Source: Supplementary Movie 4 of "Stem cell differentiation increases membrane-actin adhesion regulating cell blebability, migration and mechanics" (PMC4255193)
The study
The authors use micropipette suction, imaging and modelling to study how the cell membrane is attached to the underlying actin cortex in human bone marrow mesenchymal stem cells, before and after chondrogenic differentiation (7 days with TGF-β3), and how this relates to cell mechanics.

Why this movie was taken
It is one of five examples of single suspended cells responding to suction. The cell was detached with trypsin and is held at the mouth of a glass micropipette (inner diameter about 7–8 µm, coated to reduce friction and adhesion). The cell is on the left, the pipette on the right. In this protocol a single step of negative pressure (7.7 cm water, 0.755 kPa) is applied at room temperature, with brightfield images every 2 s for 180 s (63x objective). There is no fluorescent marker, printed clock or scale bar. Unsure: whether this cell is undifferentiated or differentiated, and exactly when suction starts relative to the first frame.

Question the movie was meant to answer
How does the part of the cell inside the pipette, and its leading edge, behave over time under suction?

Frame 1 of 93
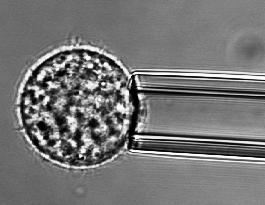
This human marrow stem cell, freed by trypsin from its substrate, has lost its adhesions and stress fibres can no longer hold it spread, so cortical tension has probably pulled it into the near-sphere seen here, roughly 20 µm across if the pipette bore is 7–8 µm. Its boundary is a composite: a lipid bilayer, with spare area typically stored in folds and microvilli, pinned by linkers such as ERM proteins to a thin, myosin-tensed actin cortex. Fine projections at the free surface may be such membrane reserves or remnants of retraction fibres. Inside, densely packed granules and vesicles fill the cytoplasm, and the nucleus cannot be distinguished with confidence.

Suction pulls this layered surface inward at the pipette mouth. If the linkers hold, membrane and cortex should creep in together as a viscoelastic body; if they fail, bare membrane can peel off and balloon ahead as a bleb, driven by cytoplasmic pressure.

At this moment the cell sits against the mouth with only a shallow, smooth cap inside, shorter than the pipette radius, while the rest stays round. That fits contact or the earliest response to suction, with no visible detachment; brightfield cannot show the cortex itself.

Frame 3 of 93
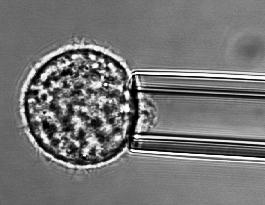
The cell's surface has just yielded to the pressure: after no clear change in the first 2 s, the cap jumps forward by roughly 1.5–2 µm within a single 2 s step. The full suction step therefore probably arrived in that step, and the earlier shallow cap reflects contact or a light holding pressure. So fast a response suggests the elastic part of the cell's behaviour, with the cortex stretching and bending and membrane folds supplying area, before slower viscous flow or actin turnover can contribute much.

The projection is now a dome about as long as the pipette radius, and granular material fills it almost to its edge. Cytoplasm has thus moved in with the surface, and no clear, organelle-free bleb is visible, so the membrane is probably still attached to the cortex, though brightfield cannot exclude a small local gap. The cell body stays round, while its rear and granules shift slightly toward the pipette, as if the cell is being drawn more firmly against the mouth.

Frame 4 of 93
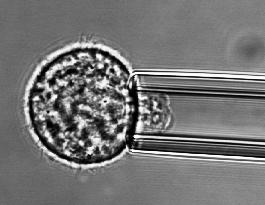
The cell is giving way faster, not settling. Its leading edge advances roughly 2.5 µm in this 2 s step, slightly more than before, and the projection is now close to one bore diameter long. The earlier idea that full pressure had arrived needs softening: suction may have begun late in the previous interval or still been rising. Once a projection passes a hemisphere, its cap cannot curve more tightly to balance suction, so further resistance must come from stretching cortex, spare membrane and viscous cytoplasm.

Granules fill most of the projection, and the cell's rear and nearby granules move about 0.8 µm toward the mouth, so cytoplasm is following the surface inward. The front has become blunter, with a thin, paler rim ahead of the granules. This could be membrane starting to lift from the cortex, or simply organelle-poor cortex or edge diffraction. It is too narrow to call a bleb, so bulk deformation with mostly intact attachment remains the likelier reading.

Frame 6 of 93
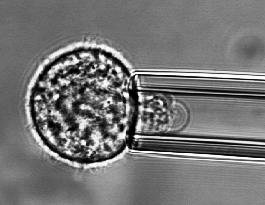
The cell's membrane now appears to be peeling off its cortex and ballooning ahead as a bleb. A smooth, organelle-free bulge emerges from one side of the blunt front and advances about 2 µm in the first 2 s, then about 1.1 µm in the next. Granules behind it are still carried forward, but only by about 0.8 and then 0.4 µm, and the cell's rear by about 0.3 µm in all. The surface is outrunning cytoplasm that is still flowing in.

That split suggests linkers failed locally, probably where adhesion was weakest, since the bleb is narrower than the bore and starts off-centre. Fluid cytosol can then filter through the cortex and inflate bare membrane, supplied by unfolding reserves or lipid flow, while the actin mesh holds organelles back. In mesenchymal stem cells with labelled actin, suction likewise first deforms the cortex and then detaches membrane from it (PMC4769141). Local cortex rupture could look similar, but granules would then be expected to spill forward. The fine arcs inside the bleb may be diffraction, so they cannot be read as cortex.

The pale rim noted earlier was therefore probably the start of detachment, which I judged too cautiously.

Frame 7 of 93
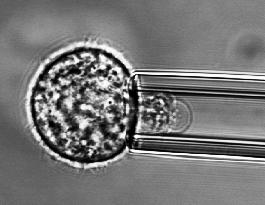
The bleb is still inflating but losing speed. Its tip advances only about 0.5 µm in this 2 s step, after roughly 1.8 and 1.2 µm in the two before, and its smooth outline broadens slightly toward the pipette walls. A slowing front fits membrane tension rising as easily recruited folds run out, plus drag on cytosol filtering through the cortex left behind. Slight widening at the base may mean linkers at the edge are still peeling. Early actin regrowth beneath the bare membrane is possible, but seconds after detachment it is probably too sparse to set the pace.

Some fine granular texture now reaches the bleb's base, so the separation from the granular cytoplasm is a little less sharp than before. Small particles may be passing through gaps in the cortex, or the cortex may be creeping forward; there is no wholesale spill to indicate a large rupture. The cell's rear and inner granules move only about 0.2–0.3 µm toward the mouth, so bulk flow continues, weakly.

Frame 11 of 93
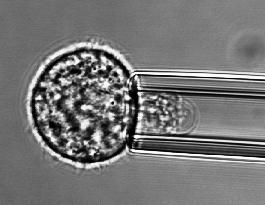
The cell is shifting from rapid bleb inflation to slow creep of the whole projection. The bleb tip gains only about 1.2 µm in 8 s, its steps shrinking from roughly 0.5 to 0.2 µm, while the granular cytoplasm and the shoulder beside the bleb advance by at least a similar amount. The clear cap therefore no longer lengthens and looks partly filled at its base, and the front is blending into a broader, rounder outline.

The old cortex is probably stretching and flowing forward under suction, carrying organelles behind it, while rising membrane tension restrains the tip. Granules leaking through a loosened or torn cortex could also fill the base, but the shoulder's advance favours bulk creep as at least part of the cause. A new cortex may be starting to assemble under the bleb membrane, though brightfield cannot show it, and nothing retracts.

Granules near the mouth drift inward about 0.3–0.4 µm, while the cell's rear barely moves, so the body is supplying cytoplasm slowly without losing its round shape.

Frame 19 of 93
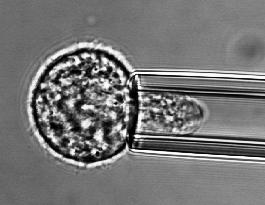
The cytoplasm is catching up with the bleb membrane, mostly in one sudden surge. About 4–6 s in, dense textured material advances roughly 3 µm along one flank and reaches the bleb membrane, while granules farther back keep creeping only 0.1–0.2 µm per 2 s. The tip itself gains about 1.8 µm over the whole 16 s, fairly steadily. The other flank keeps a pale crescent that shrinks later, so the front becomes lopsided and more tapered.

So fast and one-sided a filling probably means the layer that had held organelles back tore or loosened there, because forward stretching of the old cortex would be expected to keep pace with the creeping granules. This makes leakage through the cortex more plausible than I allowed earlier. Part of the new dark edge could be a local change in focus, since the membrane's outline changes contrast on that flank at the same moment. Actin regrowth under the bleb fits this timescale, but no retraction shows contraction.

After the surge the filled part creeps as one body. Granules just outside the mouth drift inward about 0.3 µm and those within the projection about 1 µm, while the cell body stays round, so bulk supply continues slowly.

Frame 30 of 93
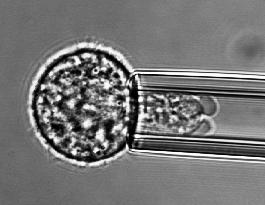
The membrane is detaching again, now at two separate places, so the filled projection I described as moving as one body was only in a temporary state. Within 4 s a clear bleb opens on the flank where the pale crescent had been, grows for about 8 s and then nearly stalls. Later a second bleb bursts from the opposite flank, reaching nearly 2 µm within 4 s and then slowing.

The sharp cleft between them suggests membrane still pinned to cortex by surviving linkers, with detachment at weaker patches on either side. Granules stop at the former dark front, which barely advances. That makes it likelier that this edge was a real cortical layer, either regrown under the first bleb or carried forward and re-attached. In other cells, actin rebuilds under blebs over tens of seconds, which fits, but nothing here shows actin.

Granules near the mouth still drift inward about 0.5 µm in 22 s, so slow bulk creep continues beneath these rapid local failures.

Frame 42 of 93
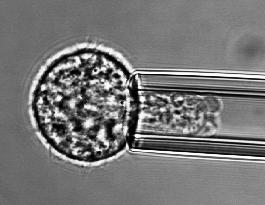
The cell is refilling its paired blebs, and the membrane between them is losing its anchorage, so the front is merging into one blunt cap. For about 8–10 s the dark former edge holds the granules back. Then the cleft springs forward about 2 µm within roughly 4 s, and granular material enters the older bleb at almost the same moment; the later bleb fills only faintly, afterwards, and stays the clearer of the two. The foremost membrane, on the later bleb, gains only about 0.7 µm.

So sudden a release suggests that the linkers pinning the cleft let go together, and that the same failure opened a path for organelles. A curved remnant still lies behind the older bleb with granules beyond it, which favours passage through or around a torn or loosened cortex over that layer simply being carried forward. Cortex disassembly is also possible.

Granules within the projection move about 0.7 µm, consistent with continuing bulk creep. The refilling resembles that of the first bleb, suggesting repeated cycles of detachment and cytoplasmic catch-up. New actin may be stabilising the bleb membranes, but nothing retracts to show contraction.

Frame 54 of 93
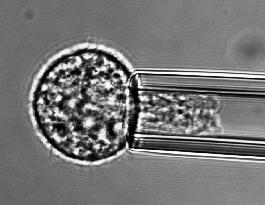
The projection has almost stopped lengthening while the cell packs cytoplasm into its former blebs. Over 24 s the foremost edge gains almost nothing, but leadership swaps: the older lobe edges forward about 0.5 µm in the first 8–12 s and then nearly stalls, while the later lobe draws back gradually by about 0.5 µm. Granular texture fills both, and the arc behind the later lobe dissolves first. The oblique remnant behind the older lobe persists longer before becoming harder to see, which fits gradual breakdown or dispersal of the old cortex.

Cytosol and membrane tension may be redistributing between connected lobes. Alternatively, new actin and myosin may be reinforcing the later lobe and starting to pull it in; in other blebbing cells a regrown cortex does this (PMC4632591). The retreat is too small, and partly focus-dependent, to choose between them.

Granules inside drift forward only about 0.25 µm in the first 20 s, while the cell's rear stays almost still, so bulk creep is down to a trickle and the remaining attachment, or a rebuilt cortex, nearly balances suction. In the last 4 s they move almost as far again, so the balance may already be giving way.

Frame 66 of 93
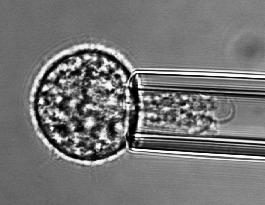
The cell's membrane has failed again, so my reading that attachment or a rebuilt cortex nearly balanced suction held only briefly. Within the first 4 s a clear, rounded bleb about 4 µm wide bursts from the later lobe, beside the cleft, and its tip advances about 1.5–2 µm. It then slows sharply, gaining under 1 µm over the remaining 20 s.

The burst accompanies a brief lurch of the whole cell. Granules throughout the projection, and the cell body more weakly, move toward the pipette several times faster than before or after, continuing a quickening that began about 4 s earlier. Extra load as the column slipped forward may have broken the linkers, or a small rise in suction may have driven both; the frames cannot separate these.

This bleb stays largely free of granules for longer than the first one did, while the granular front behind it hardly advances. Some layer at its base, probably cortex rebuilt under the later lobe, is holding organelles back while cytosol passes through.

The older lobe meanwhile draws back gradually by about 0.5 µm. Its membrane and fluid may be feeding the new bleb, or new actomyosin may be contracting; a slight focus change could exaggerate the shift. After the lurch, granules creep on slowly, about 0.5 µm over the whole interval, so bulk entry continues beneath the local failure.

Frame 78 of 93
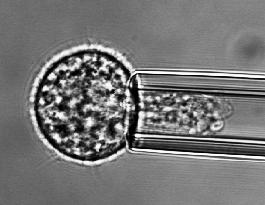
The newest bleb has stopped growing, and the cell is now filling and slightly shrinking it. Its tip holds for about 8 s, then draws back by roughly 0.3–0.5 µm as the clear cap becomes narrower and granular texture advances through its base. That is the same catch-up seen after the earlier blebs, so the layer holding organelles back has probably torn, loosened or been dragged forward. Shrinkage under unchanged suction would fit new actomyosin beginning to pull on the bleb membrane, but the movement is small, and fluid shifting to the neighbouring lobe could do the same.

That neighbour does reverse its retreat: within 4 s a small, sharply ringed body about 2 µm wide appears at its front, then edges forward only slightly. It could be a small secondary bleb or a vesicle pushed into the tip; brightfield cannot decide.

The cell's rear and most body granules stay put, so bulk entry has nearly ceased while the front keeps remodelling.

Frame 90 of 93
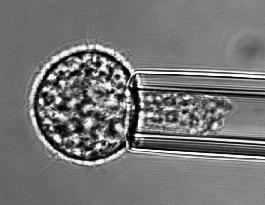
The cell has finished packing its latest bleb, and the projection ends as a granular, lopsided plug. For about 14 s the clear cap keeps shrinking: its tip eases back another 0.2–0.3 µm and its flank beside the cleft draws in somewhat more. Then over the last 8–10 s dense texture surges roughly 3 µm through the cap to its edge, which becomes darker and tapered and stops retreating. This third refilling strengthens the cycle of membrane detachment followed by cytoplasmic catch-up.

The slow shrinkage under suction remains compatible with new actomyosin pulling on the bleb, but fluid passing back or into the neighbouring lobe would do the same. The quick filling again looks like a barrier giving way locally, because granules deeper in the projection hardly move. The ringed body on the neighbouring lobe gradually loses its outline without advancing; it may have filled with cytoplasm, merged or left focus.

In the main body, granules shuffle locally with little net inward drift, and its rear stays put. No new bleb opens, but an earlier quiet spell ended in renewed detachment, so this pause need not mean lasting repair.

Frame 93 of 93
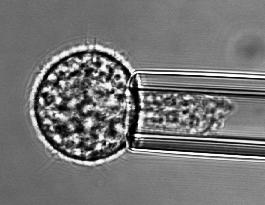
The cell ends the recording close to a standstill, with its projection creeping rather than blebbing. Over these last 6 s the tapered tip gains at most about 0.3 µm, near the limit of what can be resolved, and texture stays packed up to its edge. The neighbouring lobe holds its position, and the cell body stays round with no clear inward drift.

The one internal change is in that smaller lobe: a dark oblique band sharpens across its base within about 4 s, while a bright granule beyond it fades. This could be a cortical remnant or fold left between successive blebs, like the earlier oblique remnant, but granule rearrangement or slight focus change is equally possible.

Overall, suction first drew the cell in as a body. After the first bleb slowed, the tip gained a further 7 µm or so, while granules already in the projection moved forward 4–5 µm. More than half of the later lengthening therefore matches slow bulk creep of the whole column, and repeated local membrane detachment, each followed by cytoplasmic filling, supplied the sudden steps and the rest. Cortex rebuilding probably helps limit each bleb; it has been seen under suction blebs of labelled stem cells (PMC4769141), but here it is inferred, and attachment has not been shown to be permanently restored.

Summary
This suspended marrow stem cell resists suction with a membrane pinned by linkers to an actin cortex around granular cytoplasm. Brightfield shows membrane outline and granules; cortex and linkers are inferred.

Between 2 and 6 s, the cell yielded as one body, with granules following the surface to nearly one bore diameter. From about 6 to 12 s, membrane probably peeled from cortex, inflating a clear bleb that outran the granules and soon slowed. Granular cytoplasm surged into it at about 22–26 s and had largely filled it by 36 s. Between 36 and 58 s two more blebs opened side by side. At about 70 s the cleft between them sprang forward and the older one filled, followed by the later one, until both were packed by about 106 s. At 106–110 s another bleb burst from the later lobe during a brief inward lurch of the whole cell; it slowed, drew back slightly, and filled by 178 s. Beneath these events the granular column crept inward until about 130 s, then nearly stopped. The recording ended at 184 s with a nearly stationary, tapered, granular projection about 17 µm long.

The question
The cell's projection advances quickly at first, then creeps, with sudden local jumps. Creep of the whole granular column matches more than half of the lengthening after the first bleb slows; local detachment supplies the jumps. The leading edge alternates between granule-filled surface and smooth, organelle-free blebs, which cytoplasm later invades. Frame 1 shows the shallow starting cap, frame 6 the first bleb, frame 30 the paired blebs, frame 66 the later bleb and frame 93 the filled projection. In the paper's companion movie of a cell without blebs, the front stays granular and advances smoothly, so the jumps belong to the detachments.

The movie answers the behavioural question clearly for this cell. It only partly answers why: membrane–cortex detachment fits best, but cortex tearing and regrowth cannot be seen here. In later work on labelled stem cells under the same suction, a new actin cortex formed in each bleb before the next one opened, and blebs were much commoner in undifferentiated than in chondrogenic cells (PMC4769141). One cell of unknown differentiation state cannot test that, and the exact suction onset remains uncertain.

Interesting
1. Detachment recurred after quiet spells, although the protocol holds pressure constant. Linkers may fail by slow, load-dependent unbinding, or rebuilt cortex may be weakly attached. The last large bleb followed a surge of the whole cell that began about 4 s earlier, so slipping of the column or a small pressure change may be a trigger. Confidence: moderate for recurrence reflecting detachment, low for cause. Test: record pressure while imaging membrane, actin and ezrin together, with ezrin inhibition or constitutively active ezrin.

2. Granules paused behind the bleb base, then often passed it within seconds while arc-like remnants faded. The old cortex may act as a sieve that later tears or disassembles; the abruptness favours tearing. Confidence: moderate for a barrier, low for its fate. Test: label F-actin and track particles of different sizes, with and without actin-stabilising drugs.

3. The body shrank little while supplying the projection. Assuming axial symmetry, I estimate apparent surface area rose roughly 15–20%, far beyond the few percent a bilayer typically stretches before rupture. Folds or other membrane reserves probably unfolded. Confidence: moderate that reserves were used, low for the number. Test: three-dimensional membrane imaging, electron microscopy of folds and tether-force measurements during suction.

